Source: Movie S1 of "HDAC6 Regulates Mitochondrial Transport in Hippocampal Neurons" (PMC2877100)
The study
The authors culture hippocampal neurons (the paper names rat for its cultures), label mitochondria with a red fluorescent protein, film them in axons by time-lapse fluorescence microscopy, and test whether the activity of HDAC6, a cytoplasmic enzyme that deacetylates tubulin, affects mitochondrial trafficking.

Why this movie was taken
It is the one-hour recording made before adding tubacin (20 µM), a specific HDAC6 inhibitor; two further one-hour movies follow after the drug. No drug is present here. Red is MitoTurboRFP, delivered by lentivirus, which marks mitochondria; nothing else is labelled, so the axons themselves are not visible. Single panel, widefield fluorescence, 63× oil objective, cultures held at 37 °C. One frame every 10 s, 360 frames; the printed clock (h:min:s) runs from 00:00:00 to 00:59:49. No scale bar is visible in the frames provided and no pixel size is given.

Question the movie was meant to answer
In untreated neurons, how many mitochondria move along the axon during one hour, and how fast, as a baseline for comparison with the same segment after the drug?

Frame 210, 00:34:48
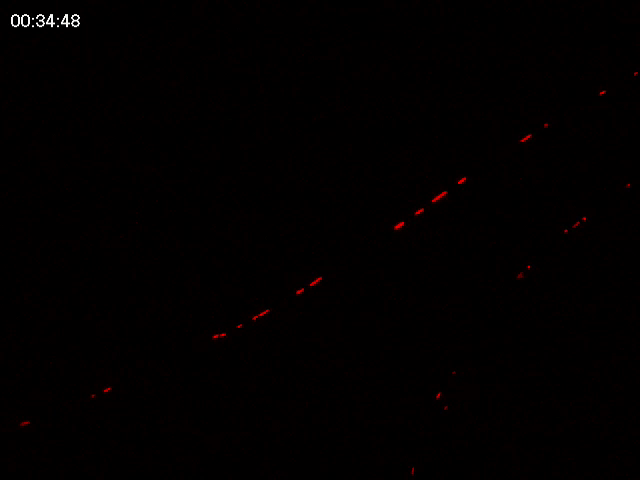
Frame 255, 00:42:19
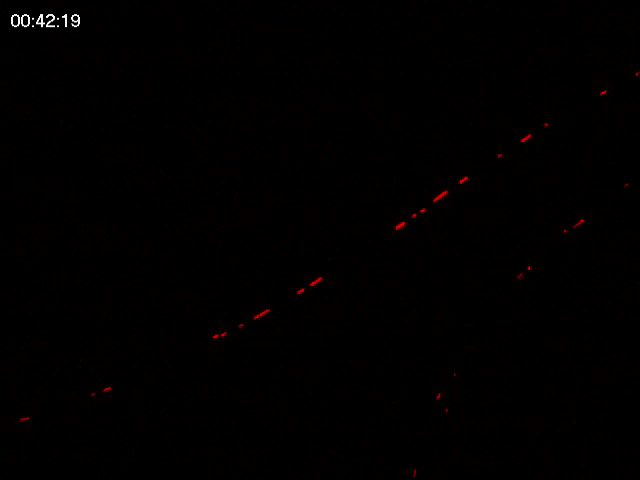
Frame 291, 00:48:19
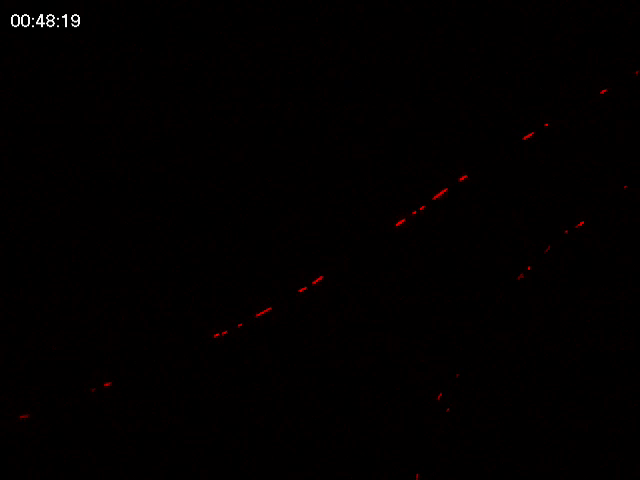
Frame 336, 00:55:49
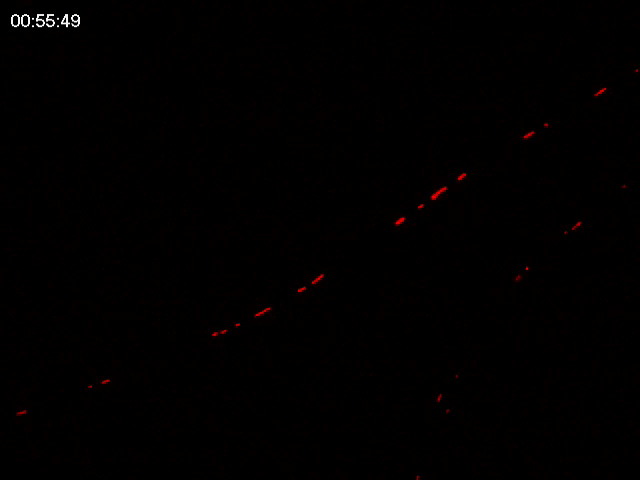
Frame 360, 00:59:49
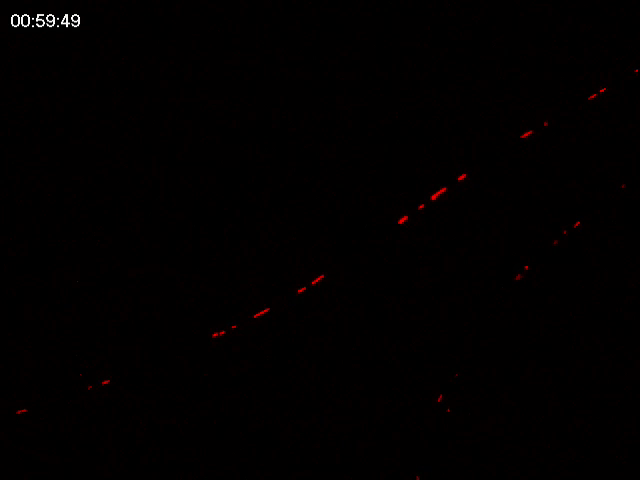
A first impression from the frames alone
A docked rod parts, rejoins, then apparently passes one portion to its neighbour. The short rod parts into two by 35:10, stays parted for about 17 min, rejoins visually by 52:20, and by 54:39 one piece lies on the adjacent long rod. The remaining spot loses about half its signal and the long rod gains a similar amount, so a mitochondrial portion probably changed places over a very short distance. In the close-ups after 54:39 the long rod looks thicker at the receiving end rather than uniformly brighter, still apparently so near the end. From established work, matrix proteins mix soon after complete fusion, so a persisting lump favours overlap or abutment. If real, docked clusters exchange units locally without long-range transport, a slow redistribution that mobile-organelle counts would miss.

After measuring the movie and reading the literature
Parked mitochondrion slips past neighbour to another
In one parked group of mitochondria in an untreated axon, a small unit moved onto the next mitochondrion, probably by slipping past its partner, and lay against one end of it for at least five minutes without visibly spreading into the rest; whether any contents were shared is untested.

Whether contents were shared is untested: one colour cannot show it. What can be seen is one event in one parked cluster of an untreated axon, of a sort that this paper's count, limited to mitochondria crossing the whole field, leaves out.

A short rod parts into two spots, P (farther from the long rod) and Q (nearer), at about 35 min. They stay apart for about 17 min, come together at 52:20, and by 54:39 one unit lies on the near end of the long rod. Relative to the outer rods, the pair falls from 0.387 to 0.205, the long rod rises from 0.808 to 0.964, and the sum is nearly unchanged, 1.188 to 1.170. No mover came in from outside; the same test finds movers at other times.

Which unit moved is inferred. The spot left behind resembles Q in brightness, width and position, not P, though it is slightly dimmer than Q. The pair becomes shorter and brighter at its peak for two frames before opening out on the far side, with its sum about 10% low. P therefore probably slid past Q; brief joining and redivision could mimic it.

Full fusion with the long rod is unlikely. Matrix protein mixes soon after complete fusion (established knowledge), yet the added signal stays at the near end and to one side until the movie ends, just over five minutes later. The far part changes from 0.391 to 0.371, but rises about 5% if the earlier baseline of 0.354 is used; mixing would give only about 10%, so that test is weak alone. In S2, the same cluster after tubacin, the lump slides off the same end and a spot of 0.187±0.036 resolves, against 0.171 for P. It is wider than P, the long rod is fitted longer, and a break and a drug intervene; fission could produce it too.

In S7, the one independent movie scored, two portions move to neighbouring rods. In the first, donor falls from 1.12 to 0.67 and receiver rises from 0.79 to 1.19. In the second, 2.52 to 1.68 and 1.58 to 2.49, but the summed signal wanders by about 10%. Neither was tested for passing or mixing. S10 was not scored.

The general kind is known: contacts usually end without fusion, and overlaps without size change were noted in fly axons. What remains new is one followed sequence: parting, probable passing, parking, apparent re-emergence. Photoactivating P would settle identity and mixing.

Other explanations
1. Complete fusion with the long rod (~10%): lump should vanish and far part brighten; the lump persists, the far-part test alone is weak. 2. P and Q briefly fuse and redivide, and a mixed portion leaves (~20%): rejoined rod at 316-322 looks continuous and refission at the old place could leave a Q-like spot; the stacking at 324-325 favours passing. Partial or transient exchange is not excluded. 3. Whether the original short rod was one mitochondrion that divided or two abutting ones: cannot tell; no central dip before frame 205, and the part-rejoin at 207-211 suits either. 4. Outside mover (<2%): gaps empty. 5. Focus or exposure change (<3%): brightness steps affect all rods, while the ratios step at 327-329. 6. For S2 only: fission of the long rod could also yield a separate spot; similar brightness to P favours P but does not prove identity.

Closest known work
Nearest: PMC4705540 (passages opened): fly larval axons; moving and stationary mitochondria fuse and divide, 0.05 events per mitochondrion per min; long overlaps of a small moving and a stationary mitochondrion without significant size change are noted and excluded. Same: small unit overlapping a stationary one. Left as new: the unit starts in a docked cluster, probably passes a sibling, and is followed to apparent re-emergence; one case. PMC4798454 (opened in full): one in 14 contacts in cultured cortical neurons ends in fusion, so contact without fusion is expected. PMC10175236 (passages opened): rat hippocampal axons; moving mitochondrion fuses with a stationary one, redox equilibrates, it divides and leaves a displaced piece; there mixing is shown. PMC3981180 (passages opened): contiguous mitochondria couple without matrix protein exchange; not transport. PMC2467486 (passages opened): same laboratory's oscillatory class, 0.2-2.5 µm. PMC8216566 (passages opened): models of exchange between stationary and motile pools. The primary kiss-and-run paper was not opened.

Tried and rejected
Outside mover: rejected with a detector that finds known movers. Focus or exposure: rejected by within-cluster ratios. Complete fusion: disfavoured by the lump; far-part test weak. Near unit Q leaving: less likely from signal and width. A fixed-window near/far ratio exaggerated the late lump because the rod shifted; replaced by edge-aligned windows. Not done: event rates, scoring of S10, mixing and passing in S7; S7 photometry is crude (mean of brightest samples). Pixel size 0.10235 µm at 63x is in the laboratory's earlier paper, but the movie may be rescaled, so distances stay in pixels.

